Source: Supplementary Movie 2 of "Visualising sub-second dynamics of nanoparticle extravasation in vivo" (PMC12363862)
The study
The authors inject upconversion nanoparticles (UCNPs, lanthanide-based particles excited at 980 nm) into the blood of living, anaesthetised zebrafish larvae. They track single particles by fast wide-field imaging and image the vessels by confocal microscopy, to study vascular permeability and the routes by which particles may cross vessel walls.

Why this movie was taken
It is an example recording from the trunk, where intersegmental vessels were examined, of a 3 days post fertilisation Tg(fli1a:EGFP) larva, whose vessels are fluorescent. UCNPs are magenta. The vessels come from a confocal Z-stack, colour-coded by depth, with the wide-field particle time series overlaid; the vessel picture is spatial context, not a live channel. Single panel. The white arrow was added by the authors to mark a location of interest. Wide-field imaging was at 20 frames per second; the clock at the top (min:s) runs from 00:00.05 to 00:24.95. Scale bar 20 µm. The particle coating is not stated for this movie.

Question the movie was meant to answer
How do individual nanoparticles move over time relative to the trunk vessels and their walls, particularly near the arrow?

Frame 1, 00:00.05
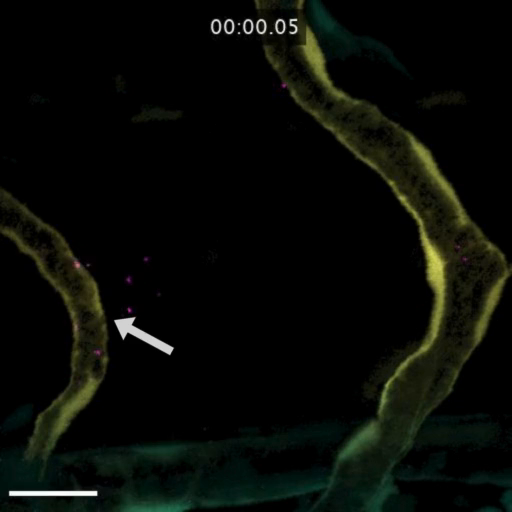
At 3 days post fertilisation, the intersegmental vessels of the zebrafish trunk carry blood between the large axial vessels and the dorsal part of the trunk, running between blocks of muscle. Two of them are seen here, rising from an axial vessel. fli1a:EGFP fills their endothelial cells, so the thin walls outline a darker lumen, about 6 to 7 µm wide in the left vessel and up to about 12 µm in the right, and the thicker stretches are probably where cell bodies bulge. The muscle and interstitium between them are unlabelled, not empty.

Endothelium normally holds particles in the blood. Known escape routes are between cells, at their junctions, or through cells by vesicles, and endothelial cells can also capture particles. The recording asks which particles are carried, held or moving near the wall.

UCNPs already occupy several compartments. Some overlap the left vessel's wall and lumen, a pair lies within the bend of the right vessel, one sits at the outer edge of the right vessel's wall higher up, and four near the arrow lie about 6 to 13 µm outside the left vessel. That group has probably left the blood earlier, but no crossing has been seen, and wide-field imaging leaves its depth uncertain. Whether these particles diffuse freely, are trapped in matrix or sit inside a cell such as a macrophage must come from their motion.

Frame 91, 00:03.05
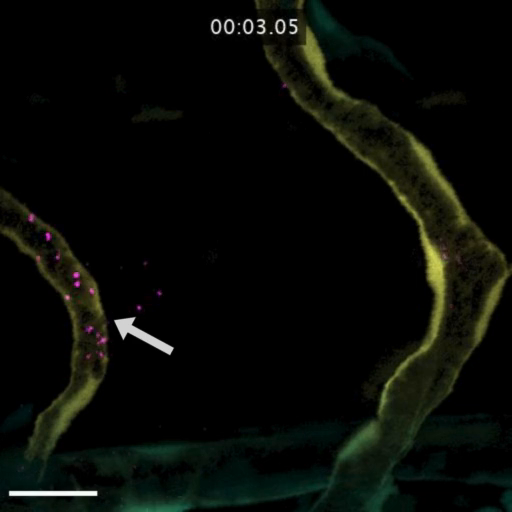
Blood flow carries most UCNPs through the left intersegmental vessel. Its lumen shows few particles at first, many at 1.5 and 2.05 s, almost none at 2.55 s and a dozen or so at 3.05 s. Heartbeat-driven flow probably contributes, since particles moving fast blur and dim within one exposure and become sharp spots when flow slows; uneven arrival is the alternative. In the right vessel a UCNP crosses the bend toward the axial vessel at about 50 µm/s around 2 s. One UCNP low in the left vessel stays within about 0.5 µm, and a second spot joins it about 1.3 µm away near 2.8 s, so this stretch of endothelium probably holds particles.

The group near the arrow ignores these surges, supporting a location outside the bloodstream. Its members shift separately: the lowest creeps about 2 µm away from the wall, another moves about 3 µm and later dims, while two move only about 1 µm. That argues against tissue drift or one shared vesicle. A free particle of tens of nanometres in water would typically wander about 10 µm in 3 s, so matrix or crowding probably hinders them. A UCNP at the wall beside the arrow at about 2.7 s slides nearly 3 µm away from the axial vessel by 2.85 s and is gone by 2.9 s, so it was probably carried in blood. No wall crossing is visible.

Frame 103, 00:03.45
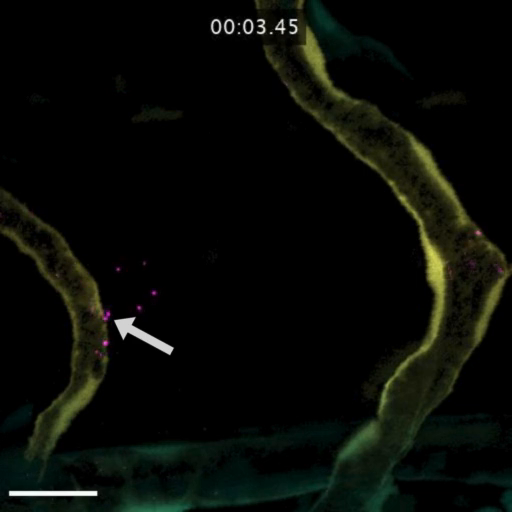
A pulse of flow empties the left intersegmental vessel. Lumen particles barely drift until about 3.15 s, accelerate away from the axial vessel past roughly 45 µm/s by 3.35 s, and are mostly lost by 3.45 s as they leave or outrun the camera. Near-stops between fast strokes and flow away from the axial vessel suggest an arterial intersegmental vessel; in other embryos arterial flow falls almost to zero between beats (PMC6294260). A UCNP against the wall opposite the arrow stays still until 3.30 s and then departs, as slower flow near the endothelium or brief adhesion would allow. The cluster lower in the vessel persists through the surge, so it is probably held.

At the arrow, a fifth extravascular UCNP appears. It is undetectable from about 2.9 to 3.1 s, then shows faintly about 1 µm beyond the wall's outer edge from 3.2 s and stays there through the surge. By 3.45 s a second spot lies beside it, carried up along the wall by the flow. The authors mark an extravasation here at about 3 s. The frames show a particle emerging just outside, but no continuous track from lumen to tissue, so arrival from another focal depth remains possible.

Farther out, one UCNP brightens almost in place, probably entering focus, while its neighbours shift by about 1 µm or less.

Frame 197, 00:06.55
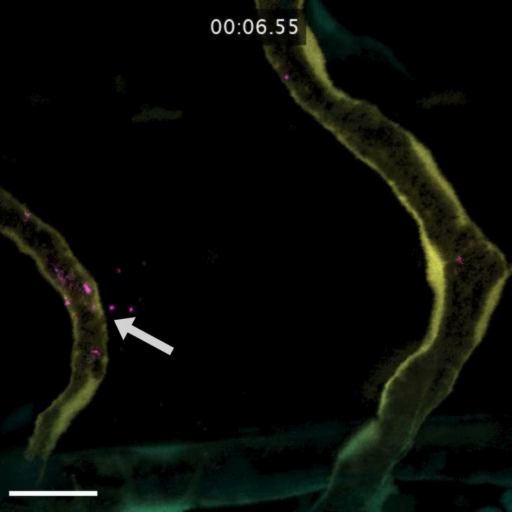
The UCNP that emerged beside the arrow now moves in perivascular tissue, or at least outside the endothelium. Its companion along the wall vanishes by about 3.65 s, as a particle passing in blood would, while the outer one brightens and remains 1 to 2 µm beyond the endothelium. It stays there while the lumen empties by 4.45 s and refills from about 5.1 s, so flow is not carrying it. It swings back to within about 1 µm of the wall near 6.1 s and out again by 6.55 s, as expected of a particle hindered by basement membrane or matrix. Junctional and vesicular routes remain open, because EGFP does not mark junctions. The particle could also have come from perivascular tissue outside the focal plane, and a small misfit with the non-live vessel outline would matter.

Farther out, two UCNPs shift 2 to 4 µm toward the vessel; one then holds almost still and the other fades. The upper pair stays within about 1 to 2 µm, so confinement differs locally. The lower left-vessel cluster persists through all these flow changes, strengthening the case for endothelial adhesion or uptake. In the right vessel, the UCNP at the outer edge of the wall slides about 1.7 µm dorsally along the endothelium near 4 s, so it is held loosely.

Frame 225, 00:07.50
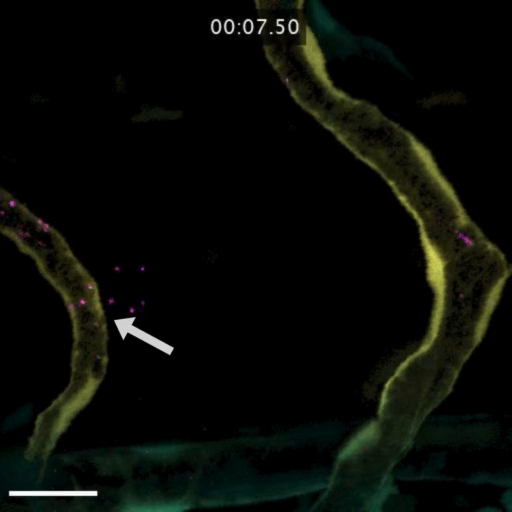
The particle beside the arrow stays outside the bloodstream and behaves as if loosely confined along the vessel's outer surface. It shifts about 1.5 µm along the wall while staying roughly 1 to 2 µm from it, even as the lumen empties by 6.70 s and refills from about 7.05 s. A gap under basement membrane or matrix could guide such motion. It neither returns to the endothelium nor escapes farther, and its route out remains unknown. Farther out, one UCNP brightens nearly in place by 6.70 s, probably entering focus. The lowest barely moves, and one of the upper pair shifts about 1 µm.

Endothelial capture lower in the left vessel now looks less secure: the cluster there survives the surge but fades from 7.25 s, while flow is slow. It may be detaching or leaving focus, so reversible adhesion is as plausible as uptake.

The right vessel drains the other way. Particles cross its bend toward the axial vessel at about 40 µm/s between 7.3 and 7.5 s, opposite to the left vessel, so it is probably venous. A UCNP high against its wall meanwhile shifts only about 1 µm, suggesting another retention site.

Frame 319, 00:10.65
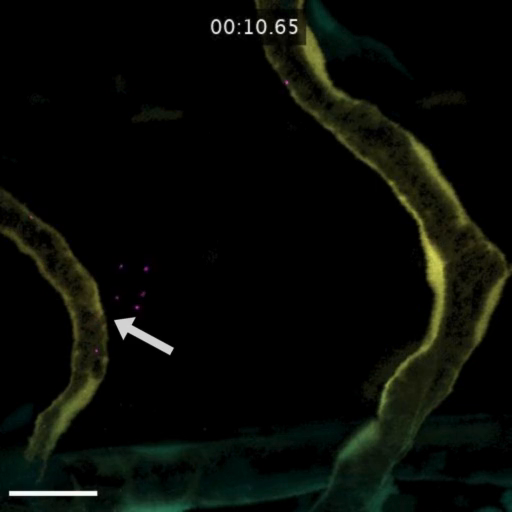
The escaped UCNP beside the arrow moves deeper into perivascular tissue, so it is not confined to a gap hugging the vessel, as I suggested. It steps about 2 µm outward by 8.05 s, wanders on to nearly 5 µm from the wall by about 9.1 s, then comes back to roughly 3 µm from 10 s onward. Displacements in both directions at varying pace fit a particle moving between matrix pores, but one short track cannot establish caging. The other four also wander by about 1 to 2 µm at different times and do not disperse, as expected of hindered diffusion.

Two particles held at endothelium support this reading. One low in the left vessel, clear again from 8.05 s, and one high in the right vessel both stay within about 0.5 µm, so tissue drift is small. Both survive while the left lumen clears by 8.55 s, refills by 9.65 s and nearly clears again, which favours adhesion or uptake. The earlier fading was therefore not lasting loss of that lower site, although a new arrival may have replaced the original. No new wall crossing is visible.

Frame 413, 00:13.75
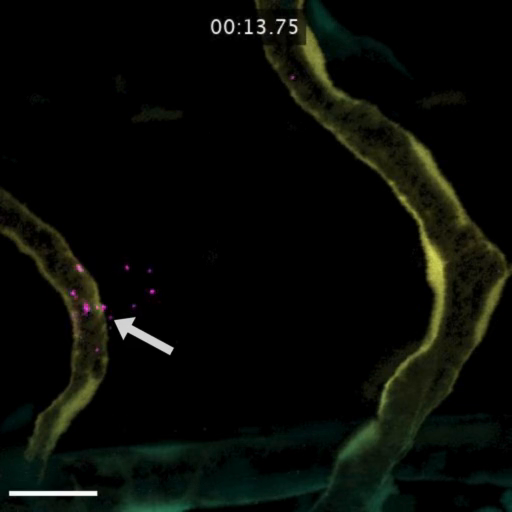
The particle that seemed to be escaping beside the arrow wanders back toward the endothelium, so my reading of progressive movement deeper into tissue was too strong. From about 3 µm outside, it drifts inward and along the vessel until, by 13.25 s, it lies within about 1 µm of the wall. This reversible excursion suits hindered diffusion in perivascular matrix; re-entry into blood is not shown.

At 13.75 s a faint UCNP remains just outside, continuous with the earlier one, while brighter particles appear from lumen to outer wall as flow refills the vessel. They may be arriving at or entering endothelium, but overlap in depth could produce the same row, so it is not proof of crossing.

The lower left-vessel particle stays within about 0.3 µm while the lumen fills, thins and refills, strengthening firm adhesion or uptake. From about 13.5 s a dimmer spot shows about 1.7 µm nearer the axial vessel, perhaps a second particle held at the same patch. In the right vessel, the held particle shifts about 1.5 µm from the wall toward the lumen, mostly between 11.15 and 11.65 s, then nearly stops. Detachment and recapture, replacement, or movement within or over the endothelium would fit.

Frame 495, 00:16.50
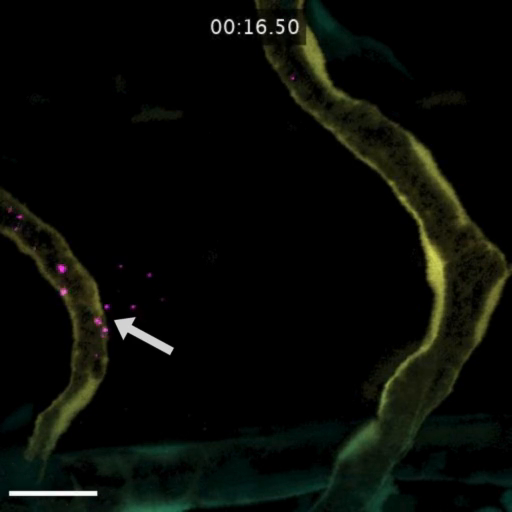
Blood-borne and extravascular UCNPs separate clearly by their motion here, with no new wall crossing. The bright pair spanning the wall near the arrow at 13.75 s is gone within about 0.2 s while the one outside stays, so the pair was most likely passing in the blood rather than entering endothelium. The lumen refills by 14.70 s, is nearly clear at 15.10 and 15.65 s, then refills by 16.50 s, bringing new particles against the same wall.

The UCNP just outside stays through this cycle, brightening as it probably returns to focus. It moves from about 1 to about 2.4 µm from the endothelium by 14.7 s, lingers there until about 16.1 s, then comes back to roughly 1 µm, again fitting hindered perivascular diffusion. Farther out, one particle wanders about 3 µm away and fades, while the others shift about 1 to 2 µm or less.

Capture low in the left vessel looks reversible: the brighter of its two spots disappears at about 14.1 s as flow picks up, probably detaching. The dimmer one, already present about 1.7 µm nearer the axial vessel, stays in place and holds still through the clearing. The right vessel's particle remains held.

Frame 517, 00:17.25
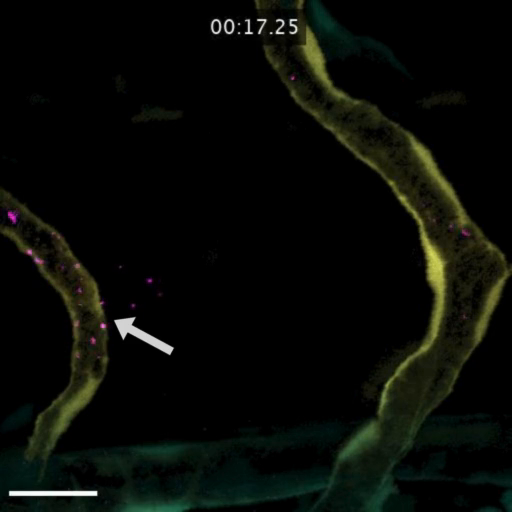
The perivascular UCNP beside the arrow moves roughly 1.5 µm inward and along the vessel, ending at the endothelium's outer edge. Most of this shift comes before 16.70 s, and the particle then stays close while the lumen empties by 16.95 s and fills again by 17.10 s. Blood is therefore not carrying it; loose contact with basement membrane or outer endothelial surface would fit. A brief overlap with signal in the wall at 16.95 s is gone by 17.10 s, so it does not show crossing or re-entry.

The bright spot lower on the same wall advances about 3 to 4 µm between 17.10 and 17.25 s, if it is one particle, which suits slow flow near endothelium.

Farther out, one UCNP is nearly still until 17.10 s, then shifts about 1 µm, and its neighbours stay similarly local, again as hindered diffusion predicts. Low in the left vessel, a faint particle survives the clearing, consistent with adhesion, but dims afterwards. The right vessel's particle remains firmly held.

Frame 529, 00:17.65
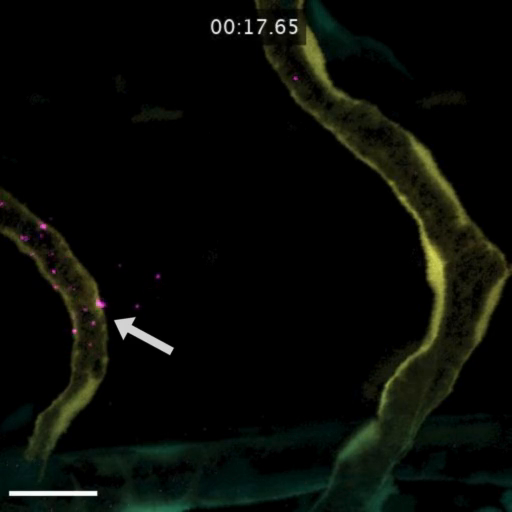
A blood-borne UCNP creeps along the wall beside the arrow until it overlaps the perivascular one at the endothelium's outer edge. It advances about 5 µm away from the axial vessel, averaging roughly 13 µm/s, and appears to slow after 17.55 s. Lumen particles stay sharp and several drift slowly the same way, so weak flow between pulses probably carries it. By 17.55 s the pair forms one bright patch across the wall, still there at 17.65 s. The arriving particle could be catching on endothelium, perhaps before uptake or passage, but overlap in depth would look the same. Whether it survives the next surge will help decide; crossing is not shown.

Farther out, one UCNP moves about 2 µm outward, mostly after 17.35 s, while a neighbour shifts about 1 µm and another fades, perhaps leaving focus. This uneven motion still suits hindered diffusion. The right vessel's bend clears by 17.55 s, yet its high particle shifts only about 0.6 µm, supporting adhesion or uptake there.

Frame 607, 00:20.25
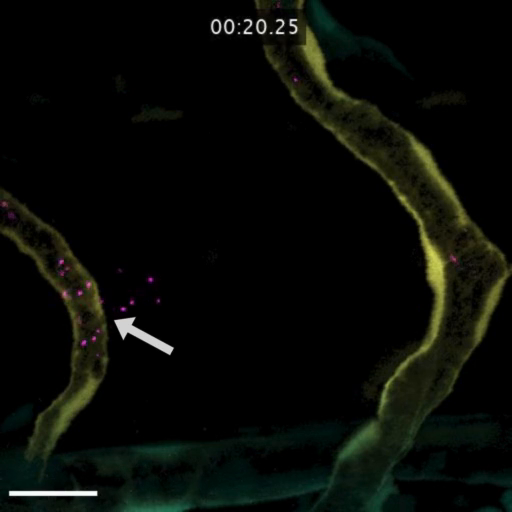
The perivascular UCNP beside the arrow appears to leave the endothelium's outer edge and travel about 4 µm into the tissue, its second large outward excursion. Most of this happens between 18.05 and 18.95 s. It reaches nearly 5 µm by 19.5 s and then shifts 2 to 3 µm toward the axial vessel by 20.25 s, so any tether to the wall was weak. Farther-out neighbours shift only about 1 to 2 µm, two of them toward the vessel. Bulk outward fluid flow is therefore unlikely, and locally variable matrix hindrance fits better.

The bright pair at the wall was probably an overlap. Its wall-side member fades by about 17.9 s while lumen particles still drift slowly, just before the lumen clears at 18.05 s, so it more likely left focus or slipped away than was torn off by the surge. The number of UCNPs outside stays at five, which gives no support for a crossing here, although an exchange of identities cannot be excluded. Another UCNP at the wall at 18.50 s also disappears by 18.95 s.

Low in the left vessel, a faint UCNP stays within about 0.5 µm from 18.05 s through clearing and refilling, restoring support for adhesion or uptake. The right vessel's high particle also remains held.

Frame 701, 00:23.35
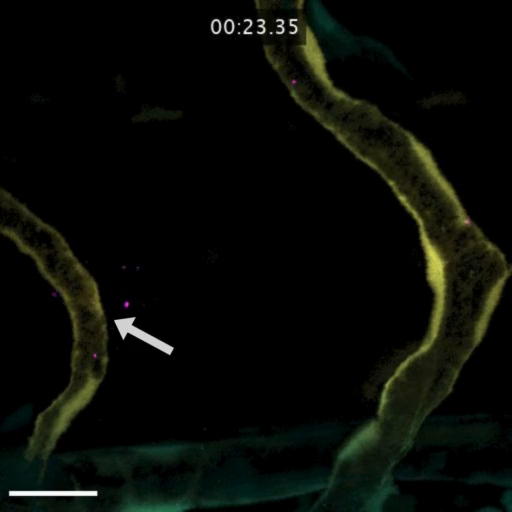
The perivascular UCNP beside the arrow stops travelling and stays about 4 to 6 µm outside the endothelium, so its outward run was not the start of steady escape. It and its nearest neighbour, 2 to 2.5 µm apart until 21.75 s, close to about 1 µm by 22.30 s. Two lobes remain visible, and the line joining them turns from across the tissue to along the vessel and back by 22.85 s. The pair opens to nearly 2 µm at about 23.05 s and is one compact patch by 23.35 s. Independent jitter in neighbouring or connected matrix spaces would do this; the brief separation argues against one shared vesicle, and overlap in depth may exaggerate the contact. A third, fainter UCNP appears about 3 µm beyond them from about 22.65 s and fades again, probably crossing focus.

Farther up, one particle moves about 4 µm dorsally and toward the vessel while its partner shifts by about 1 µm, which again favours locally variable hindrance over bulk flow.

Flow nearly clears the left lumen at 21.25 and 23.35 s. A streak along the wall at 22.85 s is gone by 23.35 s, so it was probably passing in blood. A faint spot outside the opposite wall is not continuously visible, so it shows no crossing. The lower left-vessel particle, barely visible at 22.30 s, shows again within about 1 µm, fitting adhesion less firmly than the right vessel's steadily held one.

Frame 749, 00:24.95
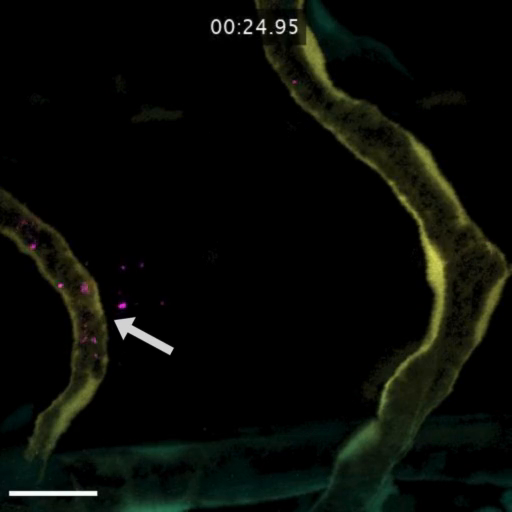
The two perivascular UCNPs beside the arrow come apart a second time, which further weakens a shared vesicle as the reason for their closeness. From one compact patch at 23.65 s they separate to about 1.5 to 2 µm between 23.90 and 24.45 s, then merge from 24.70 s, ending about 4 µm outside the endothelium. Independent jitter in neighbouring or connected matrix spaces would do this. One of the upper pair shifts about 1 µm, the faint third UCNP beyond the pair comes and goes, and another about 13 µm from the wall brightens from about 24 s, probably returning to focus.

The lumen empties by 24.15 s and refills by 24.45 s without moving this group. A particle at the wall near the arrow at 24.45 s is gone by 24.70 s, so it was probably passing in blood.

The lower left-vessel UCNP fades during clearing but is clear again at almost the same spot, favouring adhesion or uptake; the right vessel's stays held. The recording ends with hindered extravascular motion but no unambiguous wall crossing.

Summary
Intersegmental vessels carry injected UCNPs in blood while their endothelium largely separates lumen from tissue. In the left vessel, lumen particles nearly stop, accelerate away from the axial vessel past about 45 µm/s (3.15–3.45 s), are lost to blur or departure, and reappear as flow slows. Each slow spell lasts from a few tenths of a second to about a second, and they recur irregularly. Anaesthetised 4-day larvae elsewhere had about 160 beats per minute (PMC9719527), so a regular beat alone does not explain this; a slowed or irregular heart, or blood cells briefly blocking the vessel, could. Particles in the right vessel move toward the axial vessel.

Outside, four UCNPs beside the arrow ignore these surges, and a fifth appears just beyond the wall at about 3.2 s. It wanders to nearly 5 µm by 9.1 s, returns to within about 1 µm by 13.25 s, and touches the outer edge by 17.25 s. After an ambiguous overlap at 17.65 s, the most likely same particle travels about 4 µm outward (18.05–18.95 s), then repeatedly meets and separates from a neighbour (22.30–24.95 s). Its mean squared displacement, about 3 µm² in 1 s, corresponds to roughly 0.7 µm²/s, over ten times slower than expected for a particle of tens of nanometres in water. The neighbour nearest it at the start is slower and levels off near 1.5 µm², as if confined. This uncoordinated motion fits locally variable hindrance in perivascular matrix.

One site low in the left vessel holds particles reversibly, losing one at about 14.1 s. A UCNP high in the right vessel is never flushed away but creeps about 3 µm in all, suggesting loose adhesion, uptake, or a position over the vessel.

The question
The movie answers partly. It shows three behaviours: intermittent transport in blood (3.15–3.45 s and 16.95–17.65 s), retention at endothelium, and slow local wandering outside it. Near the arrow, a particle approaches and leaves the wall's outer edge without progressive escape (6.1, 9.1, 13.25, 17.25 and 18.95 s).

The authors report an extravasation at the arrow at about 3 s. The frames support a new particle emerging there: nothing is detectable just outside from 2.9 to 3.1 s, a faint spot shows about 1 µm beyond the wall at 3.2 s, and from then on five rather than four UCNPs lie outside. The crossing itself is not resolved. No continuous track joins lumen to tissue, particles at the same wall just before and after are carried off by flow, and arrival from another focal depth is possible. The patches at 13.75 and 17.65 s are better explained by overlap, and neither adds a particle outside. Wide-field depth, a non-live vessel outline and unmarked junctions prevent distinguishing junctional from vesicular routes.

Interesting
1. Extravascular UCNPs gather beside one stretch of the left vessel, with no comparable group beside the right. This could mark a leaky junction, or matrix or a phagocyte retaining particles; their independent motions make one shared compartment unlikely. Confidence is high in the uneven distribution within this focal plane, low in its cause. Live junction and macrophage reporters, imaged volumetrically from injection onward, would test it.

2. The right vessel's held particle starts at the wall's outer edge, slides about 1.7 µm along it near 4 s, shifts about 1.5 µm inward between 11.15 and 11.65 s, then slows. Detachment and recapture, replacement, vesicle transport, or hindered movement outside the endothelium above or below the vessel could explain this. Confidence is moderate to high in the shifts, low in the mechanism. Continuous three-dimensional tracking with endosome markers would help. Blocking stabilin-2, which mediates nanoparticle uptake by scavenger endothelium in the zebrafish caudal vein (PMC9665412), would test uptake.

3. The two vessels flow in opposite directions: away from the axial vessel on the left, toward it on the right at roughly 40 to 50 µm/s for the particles that can be followed. The left is therefore probably arterial and the right venous. In other embryos arterial intersegmental flow drops nearly to zero between beats while venous flow stays faster at its minimum, and venous vessels are usually flanked by arterial ones (PMC6294260). That would also explain why the left shows more sharp particles, since only slow ones are resolved. Confidence is moderate to high. An arterial reporter, blood-cell tracking and simultaneous heartbeat recording would decide.

